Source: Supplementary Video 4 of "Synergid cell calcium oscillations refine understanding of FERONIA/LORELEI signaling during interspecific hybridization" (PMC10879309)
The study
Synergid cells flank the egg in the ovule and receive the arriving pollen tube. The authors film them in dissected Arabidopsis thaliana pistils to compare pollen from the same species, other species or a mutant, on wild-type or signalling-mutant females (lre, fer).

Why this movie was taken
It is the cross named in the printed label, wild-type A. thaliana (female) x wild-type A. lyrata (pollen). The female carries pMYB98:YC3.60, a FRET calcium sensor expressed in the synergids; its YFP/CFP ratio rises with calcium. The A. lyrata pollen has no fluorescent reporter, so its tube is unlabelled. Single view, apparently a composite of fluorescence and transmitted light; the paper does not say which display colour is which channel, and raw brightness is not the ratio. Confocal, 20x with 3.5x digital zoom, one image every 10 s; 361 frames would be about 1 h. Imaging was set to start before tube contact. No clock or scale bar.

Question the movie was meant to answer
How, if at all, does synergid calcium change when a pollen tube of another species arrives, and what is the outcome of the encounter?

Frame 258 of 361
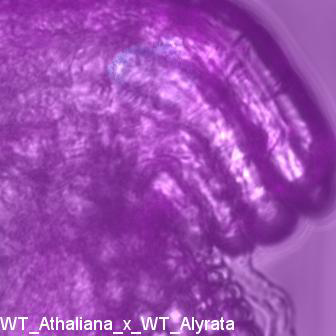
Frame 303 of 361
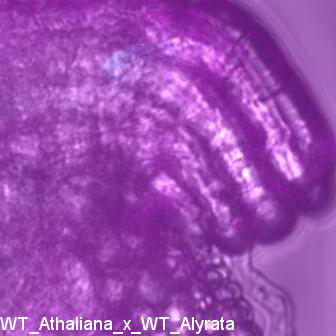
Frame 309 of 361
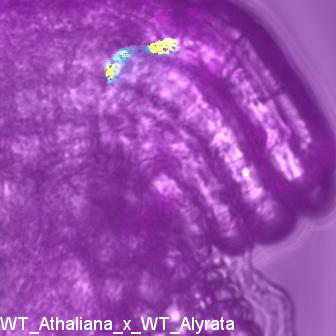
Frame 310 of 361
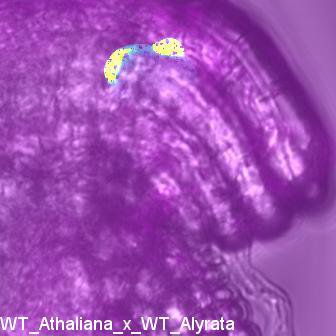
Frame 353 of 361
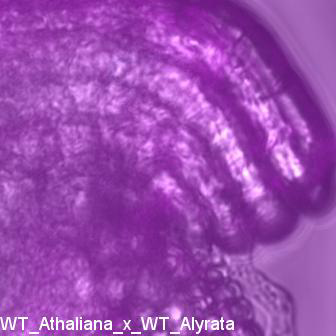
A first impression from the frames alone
Calcium pulsing runs down without a visible burst or synergid collapse. The pulses weaken, space out and nearly stop. No signal floods beyond the outline, and there is no abrupt reporter loss of the kind seen in the same-species film. In same-species crosses the oscillation normally ends with tube burst and degeneration of the receptive synergid. Rundown without that ending could mean desensitisation, loss of the stimulus as the tube grows past, or a failed final step. Bleaching and focus drift remain open because baseline signal also falls.

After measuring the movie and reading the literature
Calcium pulses fade without a final burst
In one ovule visited by pollen of a related species, the calcium pulses of the cells beside the egg shrank over the hour and ended without the flash and cell loss of a same-species burst, but pulses also shrink before a normal burst, so the fading itself is not special.

Two limits come first. The A. lyrata tube is unlabelled, so its fate cannot be tested, and the raw sensor channels are not in the movie, so the ratio test that the first reader asked for cannot be run.

Within those limits the fading is there, in 1 of 1 ovule. Median pulse height falls in four steps from 21.3 to 6.3 in the lower cell and from 27.2 to 5.8 in the upper (frames 45-303), and two other measures agree. The outline is still visible at frames 322, 330 and 350, with no flash. Collapse was judged by eye, because the area measure was unreliable on dim frames.

Two parts of the description do not hold well. Spacing changes little until about frame 303, from 50 to 70 s in the lower cell. The course is also not a plain decline: the upper rim holds a plateau at frames 165-241 and swells again at 304-318. That late swell restores the upper cell to its early height (29.5 against 27.2) but not the lower cell (8.0 against 21.3). Sensor loss is therefore unlikely to explain the upper cell and remains open for the lower.

The main result against a special reading came from the control. Same-species pulses also shrink: the median in that movie drops from 18.8 to about 8 before the burst (overall trend not significant, p=0.28), and both plotted same-species traces fade before burst. O. pumila fades more completely (Spearman -0.85), while myb pulses rise late. Fading is thus neither unique to nor required for failed reception. The clearer difference is the ending: a flash and partial outline loss in 1 of 1 same-species movie, and none in 2 of 2 wild-type x foreign-species movies.

The source paper has this already. It saw no burst in ten A. lyrata and ten O. pumila crosses, and the top trace of Fig. 3A matches this movie by eye. Failed reception of A. lyrata tubes was known before (PMC4792959). The replicate traces in the supplementary figures were not available.

I put real waning without a visible burst at 75%, sensor or optical causes at 15%, displacement at 7% and an unseen burst at 3%. The cause of waning is untested. Ordinary waning plus a missing final step is the simplest reading. A slow late swell in 2 of 2 foreign-species movies is the only lead left, at about 10%.

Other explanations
1. Bleaching, focus drift or ratio clipping as main cause: about 15%. For: lower cell does not recover (8.0 against 21.3 at frame 311); whole-field dimming; traces in non-pulsing lre also slope down; ratio processing subtracts and despeckles. Against: upper cell recovers fully (29.5 against 27.2); most background loss precedes the pulses.
2. Displacement or deformation moving cells out of ROI or plane: about 7%. For: outline deforms at frames 206-236, focus steps. Against: fixed, moving and box measures all decline.
3. Unseen tube burst, with the frame 165-241 plateau or 304-318 swell as its final rise: about 3%. For: tube unlabelled; the upper rim thins after the plateau. Against: slow (about 13 and 2 min) rather than a two-frame flash, pulses and outline continue, and authors report no burst.

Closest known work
Nearest: PMC10879309 (opened), the source. Same: cross, apparent trace, no burst. Different: it does not comment on within-trace fading or the late swell; nothing else is left as new. PMC4792959 (opened in passages): A. lyrata tubes reach A. thaliana embryo sacs but reception fails with overgrowth; same outcome, no synergid calcium time course in the passages read. PMC4412406 (not opened; abstract): turan and evan mutants, overgrowth without rupture; mutant females. PMC3836714 (not opened; abstract): MYB97/101/120 in tube-synergid interaction. Ngo 2014 and Denninger 2014: not read, known only as cited in a check (about 45 min of oscillations, then rupture with a final rise).

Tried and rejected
Fading as specific to foreign pollen: rejected, because same-species movie and both plotted same-species traces also shrink. Repeated frames: none. Flicker as pure noise: many runs last 1-2 frames with near-zero autocorrelation, but they match published spikes. Whole-field green excess: driven by background. Moving-zone top-200-pixel height saturates, so the box measure replaces it. The box peak-finder picks up noise at its low threshold (myb intervals of 30 s, counts after frame 325), so late counts are not used. Outline area: too coarse to test collapse.

